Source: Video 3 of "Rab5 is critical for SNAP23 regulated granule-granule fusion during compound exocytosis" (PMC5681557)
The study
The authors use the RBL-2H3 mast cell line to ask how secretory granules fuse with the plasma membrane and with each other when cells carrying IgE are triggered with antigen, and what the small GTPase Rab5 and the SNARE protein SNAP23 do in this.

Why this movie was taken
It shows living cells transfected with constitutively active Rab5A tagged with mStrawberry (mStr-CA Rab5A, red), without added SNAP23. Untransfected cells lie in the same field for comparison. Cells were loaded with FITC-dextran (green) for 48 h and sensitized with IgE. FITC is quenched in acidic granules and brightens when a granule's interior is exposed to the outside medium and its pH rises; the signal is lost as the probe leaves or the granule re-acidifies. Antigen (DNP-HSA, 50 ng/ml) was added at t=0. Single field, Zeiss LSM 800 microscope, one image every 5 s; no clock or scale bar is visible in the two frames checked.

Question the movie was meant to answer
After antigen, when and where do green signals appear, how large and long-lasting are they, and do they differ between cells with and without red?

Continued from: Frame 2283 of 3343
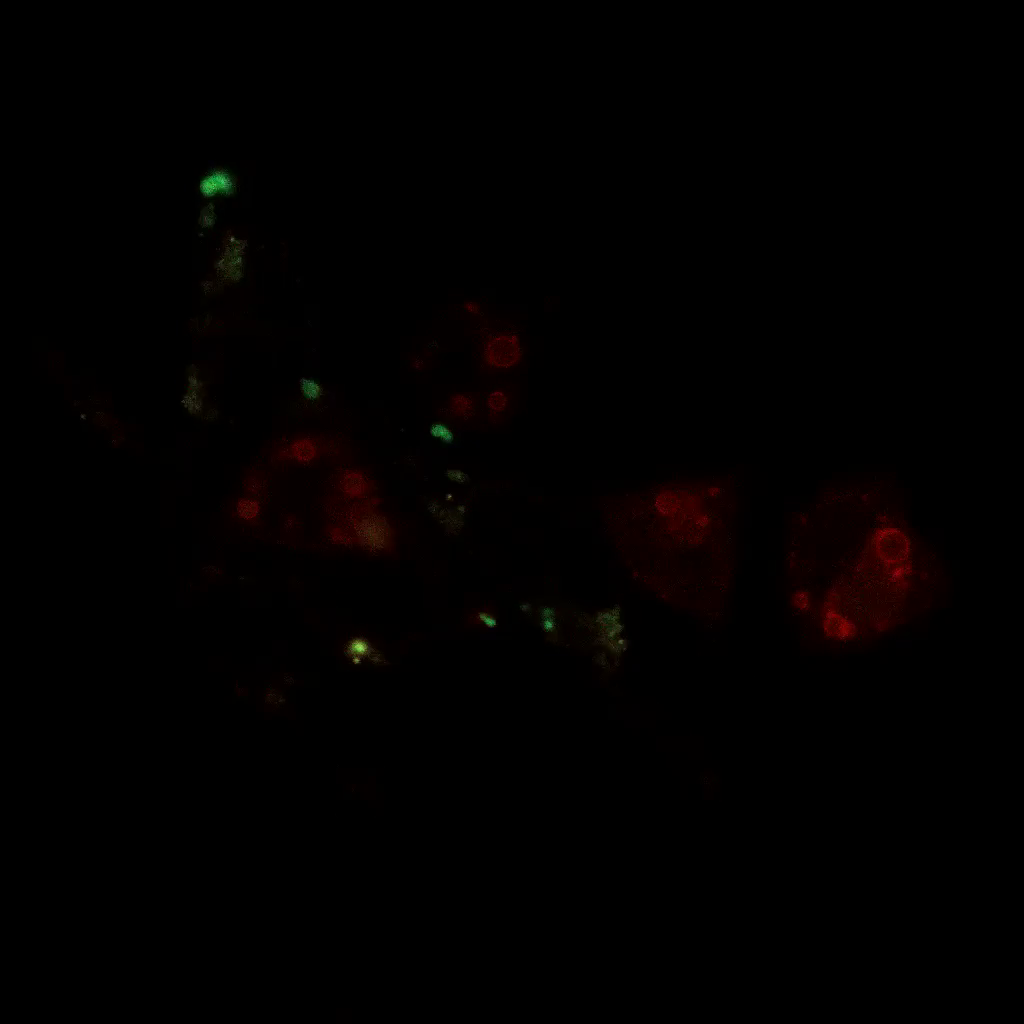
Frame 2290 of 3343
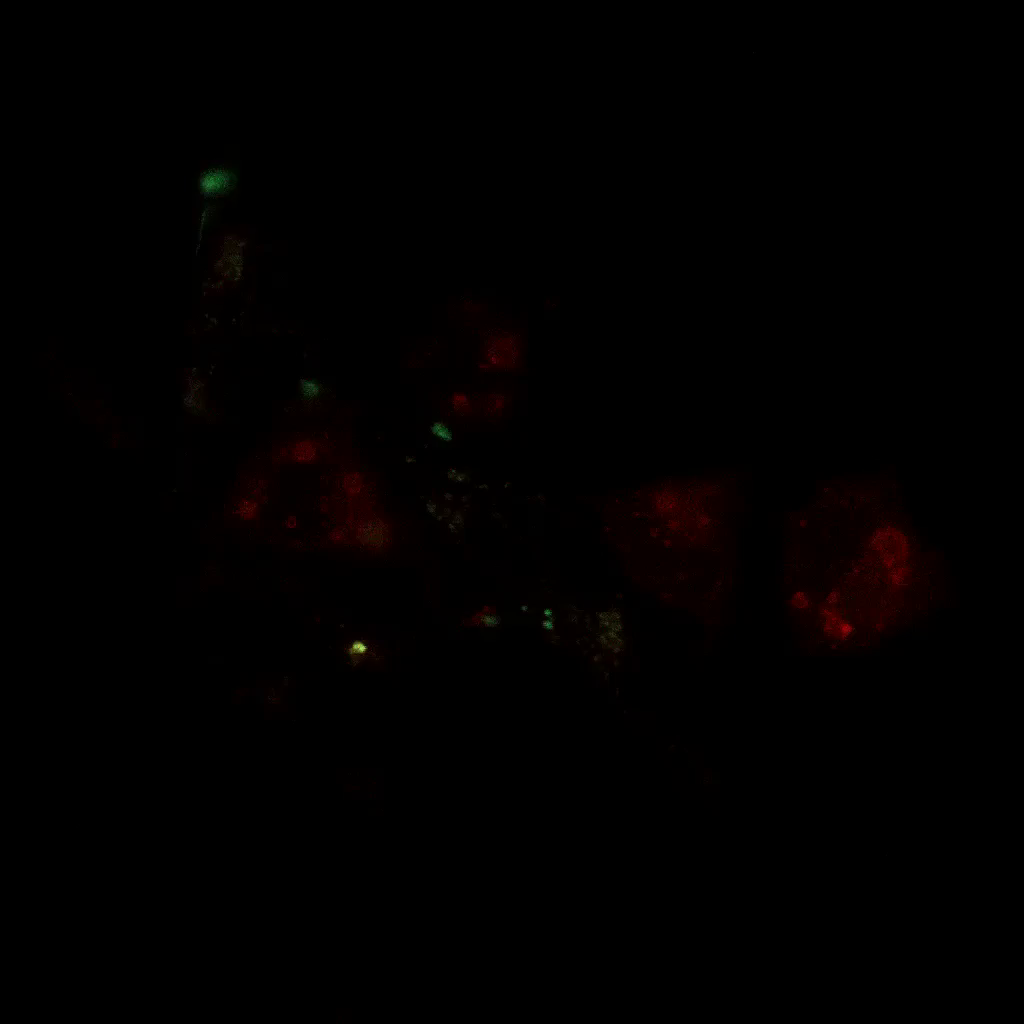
The cells show no convincing new granule opening; the optical plane has moved again within a single image, probably toward their attached side. In all four main CA Rab5A cells the giant rings fill in together, while small Rab5A spots appear beside them and a small ring emerges in the earlier responder. This again shows that giant vesicles coexist with small endosomes that have not merged into them, and none releases FITC.

The mottled areas now separate into many distinct small dots, supporting clusters of ordinary granules or lysosomes in cells without visible Rab5A. From the outer FITC body a faint thin strand runs back toward the mottled patch. It is probably a cell process or retraction fibre, which strengthens the idea that such bodies sit on thin extensions, though the strand's link to a cell is not resolved. That body blurs into one dimmer mass, but this is not evidence that its lobes fused or emptied.

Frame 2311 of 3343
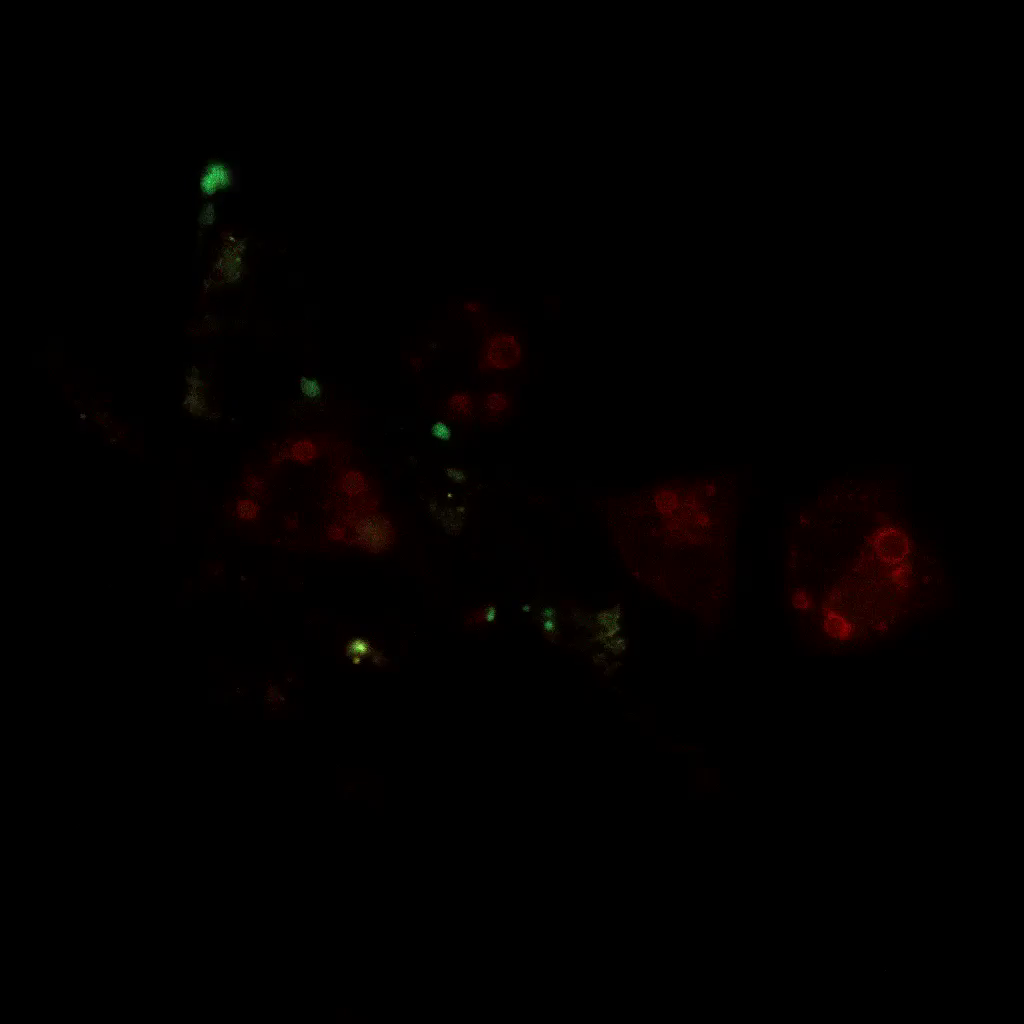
The cells probably opened no new granules here; the optical plane climbs back through them, which shows how their compartments are stacked. In the main CA Rab5A cells, the giant vesicles regain their rims step by step, with the clearest dark centres in the rightmost and uppermost cells, while several small Rab5A spots and the responder's small ring fade. If the earlier plane was near the attached side, small endosomes lie low and the giant vesicles bulge higher. The rings show no FITC release.

Outside these cells, the outer FITC body sharpens and brightens in place, so its dextran was retained. The thin strand below it gives way to a small, faint FITC-bearing swelling, probably a thickened part of the same process at this height, though a separate fragment is possible. A tiny bright dot appears in the central granule cluster and persists for two views, too closely tied to refocusing to call a fusion. The dextran beside the weak Rab5A patch becomes compact again without switching sides.

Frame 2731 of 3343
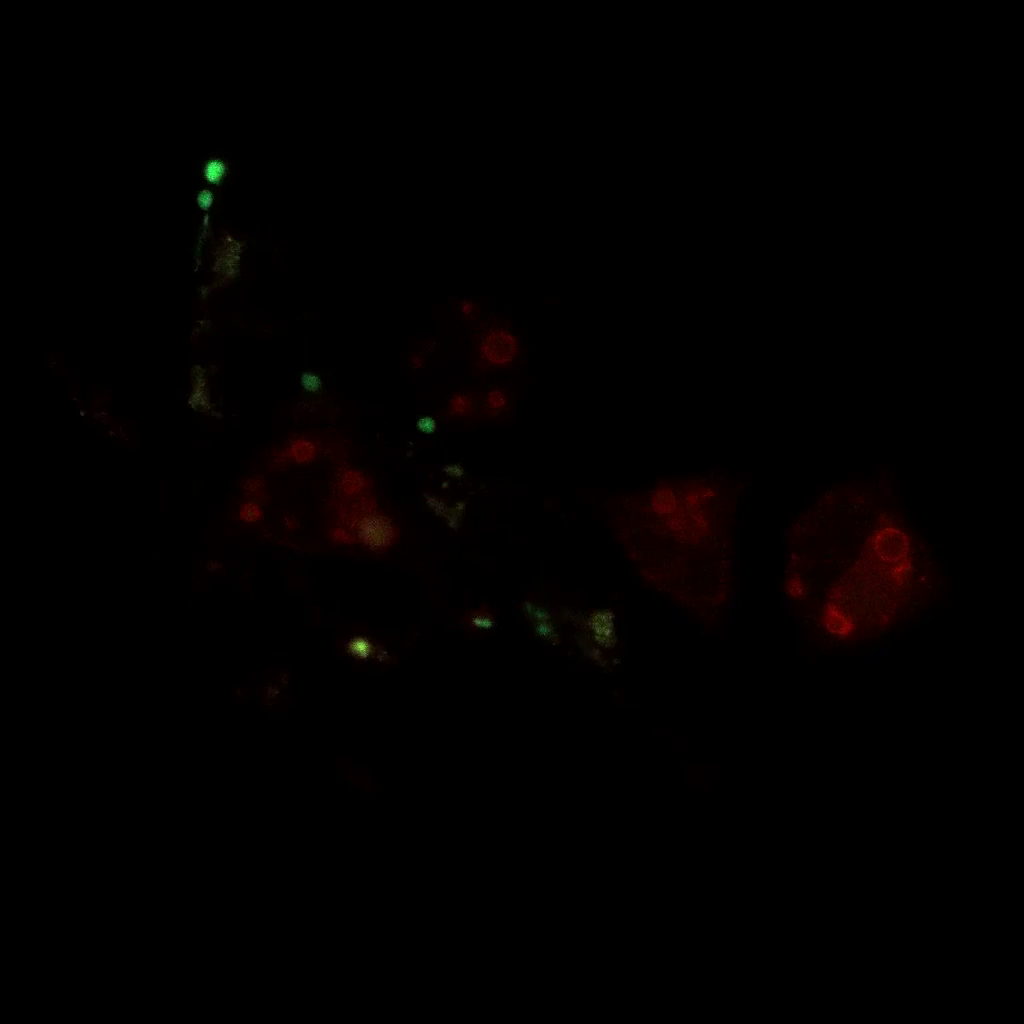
The dextran-bearing body beyond the mottled patch comes apart into two round FITC compartments. The lower one slides gradually back along the strand while the outer one stays nearly in place, until a clear gap opens between them. Both remain bright, so they keep neutral dextran. Their separation without a lasting shared lumen shows that they had probably only been touching, so the joining suggested earlier was most likely not granule fusion. The swelling below them narrows into a beaded, FITC-bearing strand reaching toward the mottled patch, which strengthens the case for compartments carried on a thin cell process, though detached membrane remains possible.

The compartment near the central granule cluster continues to drift away and becomes rounder without emptying. The rod-shaped dextran compartment beside the weak Rab5A patch keeps changing its angle, consistent with free tumbling.

The four main CA Rab5A cells keep their FITC-dark ringed vesicles in place and release nothing visible, so late FITC activity still consists of retained, moving compartments more than new exocytosis.

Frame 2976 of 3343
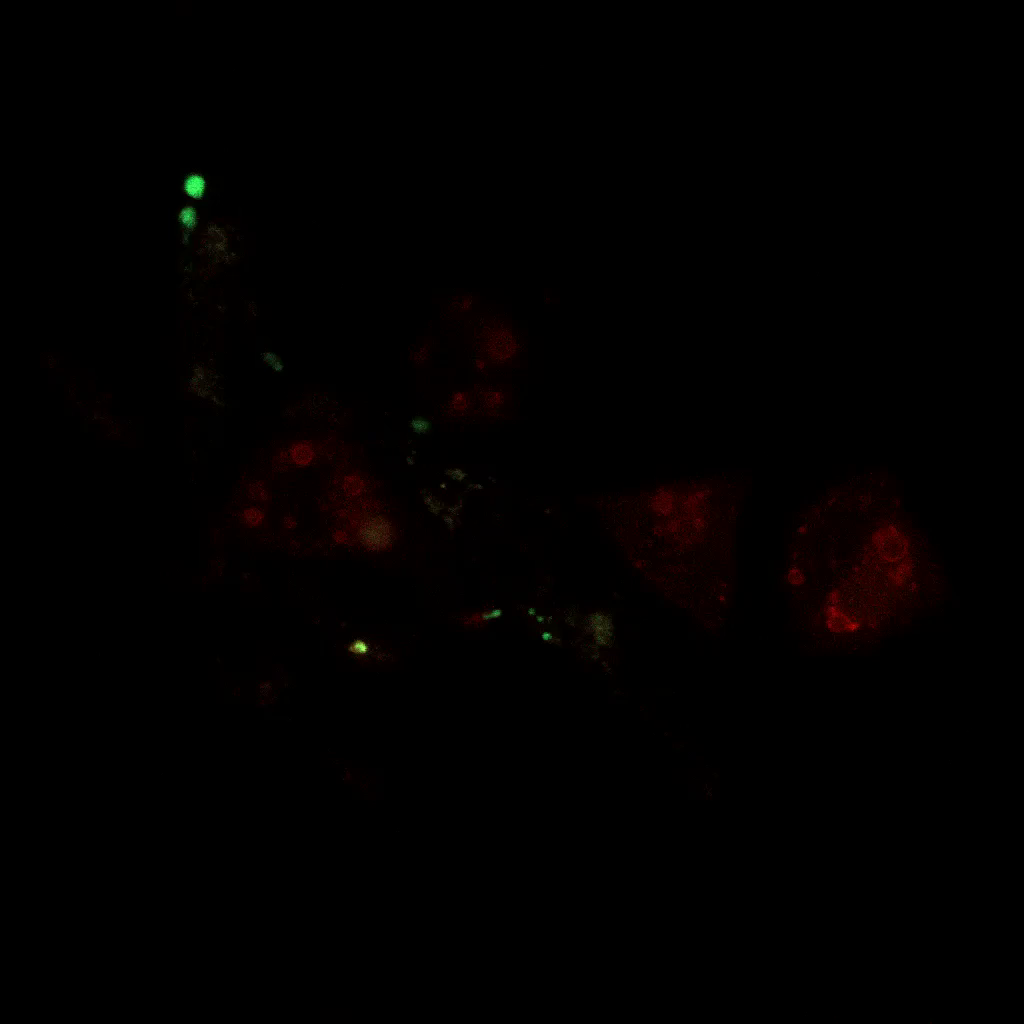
The process beyond the mottled patch probably retracts: its two FITC compartments slide back together toward the granule-filled cell, roughly keeping their spacing, while the beaded strand behind them shortens to a faint stub. The lower compartment swells and trails a tail midway, perhaps as dextran from the strand gathers there, then looks compact again. Both stay bright, so their dextran remains neutral and retained. The joint motion supports compartments carried on one thin process, although a drifting fragment remains possible.

The round compartment above the earlier responder moves away, quickly at first and then slowly, and becomes narrower and dimmer well before the final focal shift. A flattened body turning edge-on would fit, as would partial dextran loss.

In the central cluster, small FITC dots sharpen early, blur and sharpen again at the end with focus, so they are not fresh openings. The CA Rab5A rings blur then too, but their vesicles stay FITC-dark, with no visible release.

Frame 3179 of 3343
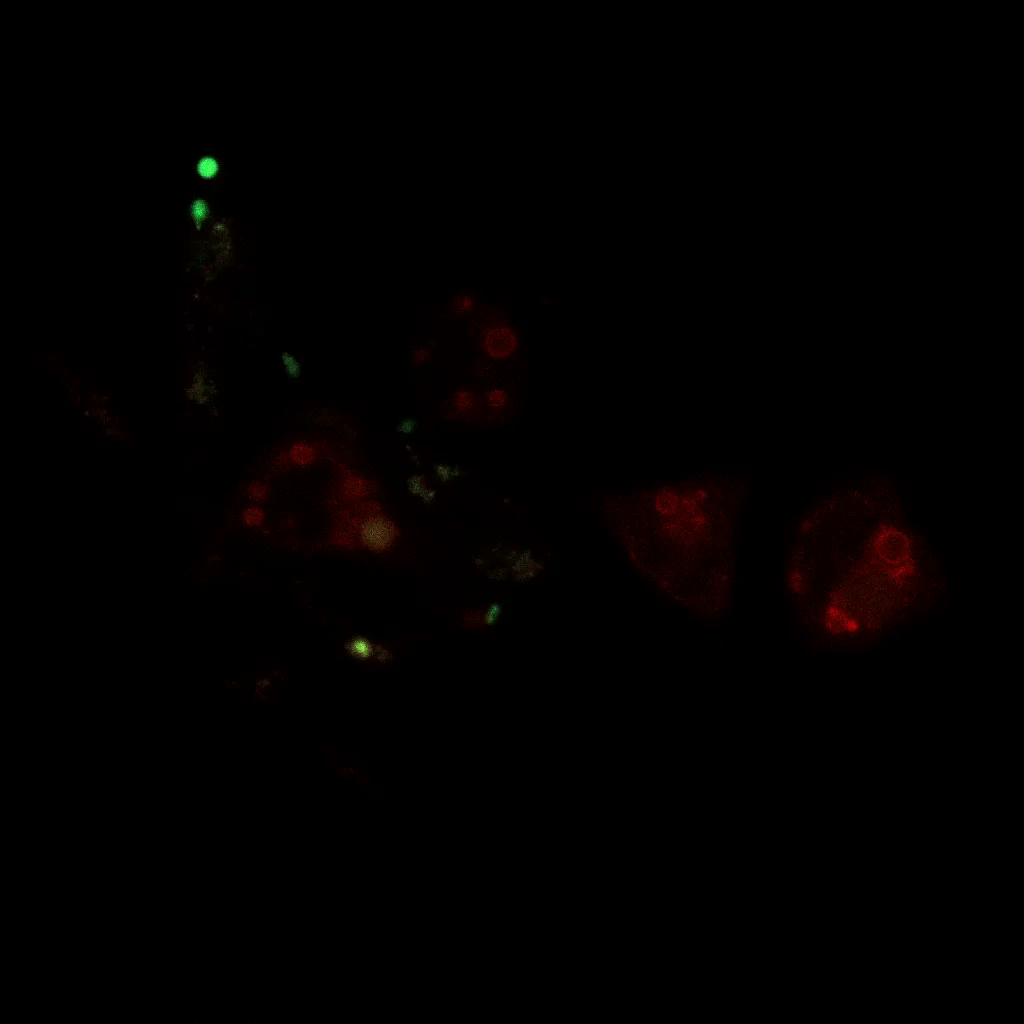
An apparently untransfected cell between the Rab5A cells probably pulls in its far end. Its lower granule cluster creeps inward at first, then from about frame 3140 glides steadily toward the central cluster, covering about twice the largest ring's width by the end. The central cluster is reshaped at the same time, and it and the dextran compartment beside it shift toward the earlier responder. The Rab5A cells hold their positions, so this is not stage drift. The slow start followed by an even speed fits actomyosin-driven retraction once an adhesion lets go, more than a single elastic snap. The small FITC dots on the lower cluster travel with it and then disappear near the end, so their loss could be movement out of the plane and cannot be called dextran release.

The outer FITC pair reverses, moves outward and spreads slightly apart while staying bright. I was too quick to call this a retracting process; a flexible or loosely tethered fragment now fits equally well. The rod-shaped compartment keeps tumbling beside its weak Rab5A patch.

The four main Rab5A cells keep FITC-dark ringed vesicles and show no new release.

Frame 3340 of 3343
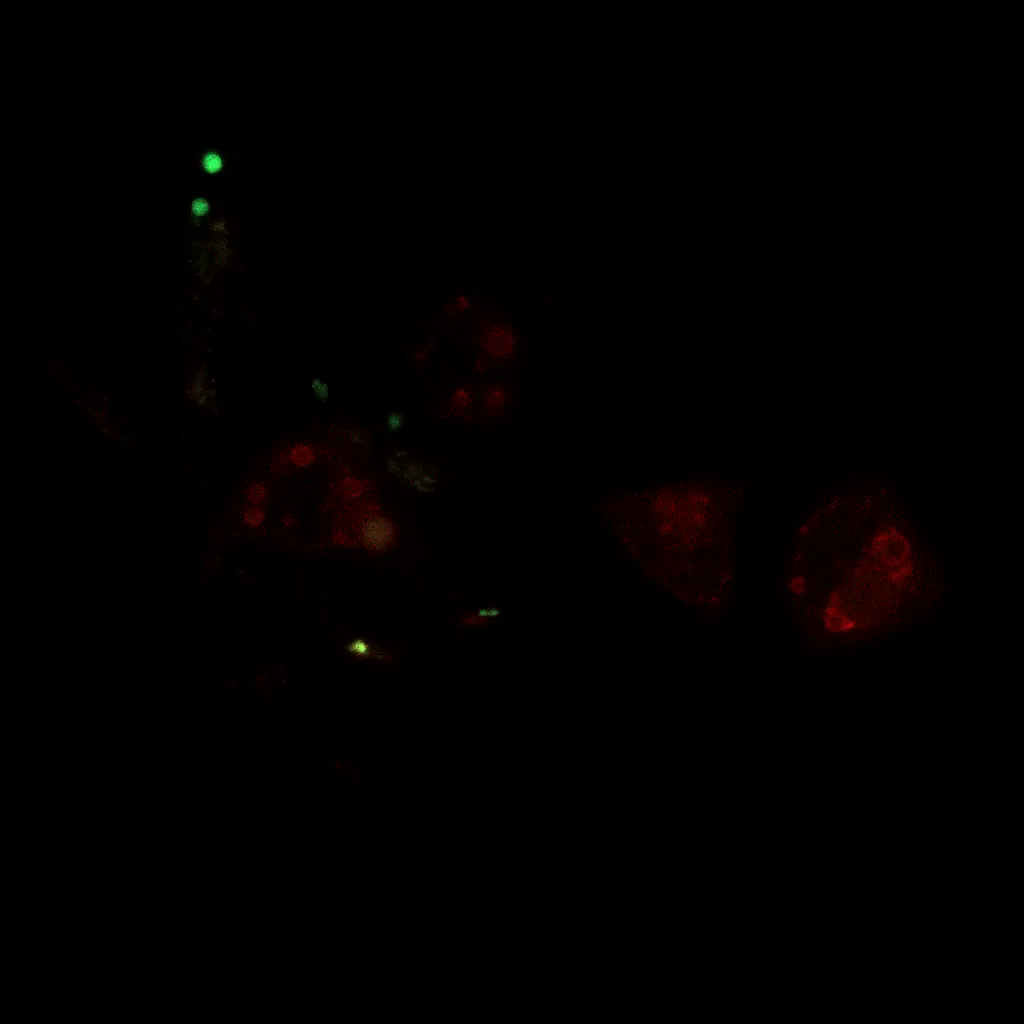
The apparently untransfected cell between the Rab5A cells finishes pulling itself in. Its lower granule cluster keeps gliding inward at nearly the same speed as before, then stops within about a dozen frames near frame 3260 as it packs against the central cluster. The pair becomes one compact group and barely moves afterward. An even speed and a sudden stop fit active contraction that ends when the cell body is reached, more than passive recoil, which should slow gradually. The granules are crowded together, but nothing shows that they fuse.

The dextran compartment beside this cluster nearly disappears during the rearrangement, then relights in almost the same place. It was therefore probably lifted out of the plane, not emptied, although brief re-acidification is possible. The compartment above the earlier responder now drifts steadily back toward that cell, which suggests a loosely tethered body. The rod beside the weak Rab5A patch swings level and looks two-lobed, while the outer pair stays bright.

The main CA Rab5A cells keep their giant vesicles FITC-dark to the end. Clear release in them was thus limited to the early responder, and lasting FITC elsewhere mostly marks retained dextran.

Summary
RBL-2H3 mast cells hold mediators in acidic granules, where FITC-dextran is quenched. Antigen crosslinking of IgE should drive SNARE-mediated fusion, and a fusion pore then neutralises the granule and brightens the dextran. I give frame numbers because no clock is shown; moving and flashing objects change at least every six video frames, so each 5 s image probably spans no more than that.

The cells looked quiet through frame 22. One of four main CA Rab5A cells then responded at three sites. By about frame 109 a very large compartment lit dimly; it lost over half its FITC by frame 554 and stayed faintly lit, so it may have been only partly neutralised. Near frame 151 an edge site lit strongly, became two-lobed and faded by frame 554, probably through a narrow pore or by re-acidification. Near frame 223 a deeper compartment flashed and was almost gone by frame 241; from about frame 500 a Rab5A ring grew clearer at that place. The other three cells released nothing visible, and giant Rab5A-ringed vesicles stayed FITC-dark.

Outside these cells, small spots changed independently, and one point flashed for a single view at frame 1267 and vanished. The larger bodies seen by frame 2024 were earlier compartments that had moved and come into focus. Most late FITC was retained dextran that moved. Between frames 2976 and 3340, an apparently untransfected cell pulled in its granule clusters.

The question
Partly. The clearest release in a CA Rab5A cell comprises a large edge compartment that brightened abruptly and faded slowly (frames 151–554), and a deeper one that flashed within about twenty frames (223–241). The first fits joined or neighbouring granules opening through a restricted pore, but both come from one cell. Outside the Rab5A cells, most signals were smaller and ranged from one view (frame 1267) to very persistent; large, lasting bodies also occurred there (frames 1622–3340). Size and duration therefore do not cleanly separate the two groups. Invisible outlines of untransfected cells, focal shifts, drifting particles, the missing clock and possible autofluorescence or trapped dextran prevent a firm comparison.

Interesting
1. The edge compartment had no evident Rab5A ring, while ringed giants stayed dark; yet a Rab5A ring later formed where the deeper compartment flashed. Other work describes giant, exocytosis-competent granules in mast cells expressing CA Rab5 (PMC6442490), so dark rings may be unopened granules, while Rab5A could also be recruited to membrane retrieved after release. Confidence is moderate for both observations and low for the cause. Imaging a pH-stable dextran with a granule marker such as CD63, then neutralising with ammonium chloride, would show whether ringed vesicles hold quenched dextran.

2. Bright dextran bodies moved for long periods beyond the mottled patch, above a thin strand (frames 1381–3340), and another tumbled beside a weak Rab5A patch. They could be compartments in cell processes, or shed fragments. Confidence is high for the movement and low for their identity. A membrane dye, z-stacks and an external quencher could distinguish these.

3. The late inward glide of a granule cluster, at nearly constant speed (about frames 3140–3260), suggests active contraction after detachment, perhaps linked to antigen signalling or to light damage. Confidence is moderate. Cells without antigen, lower light and myosin inhibition, with the membrane labelled, would test this.

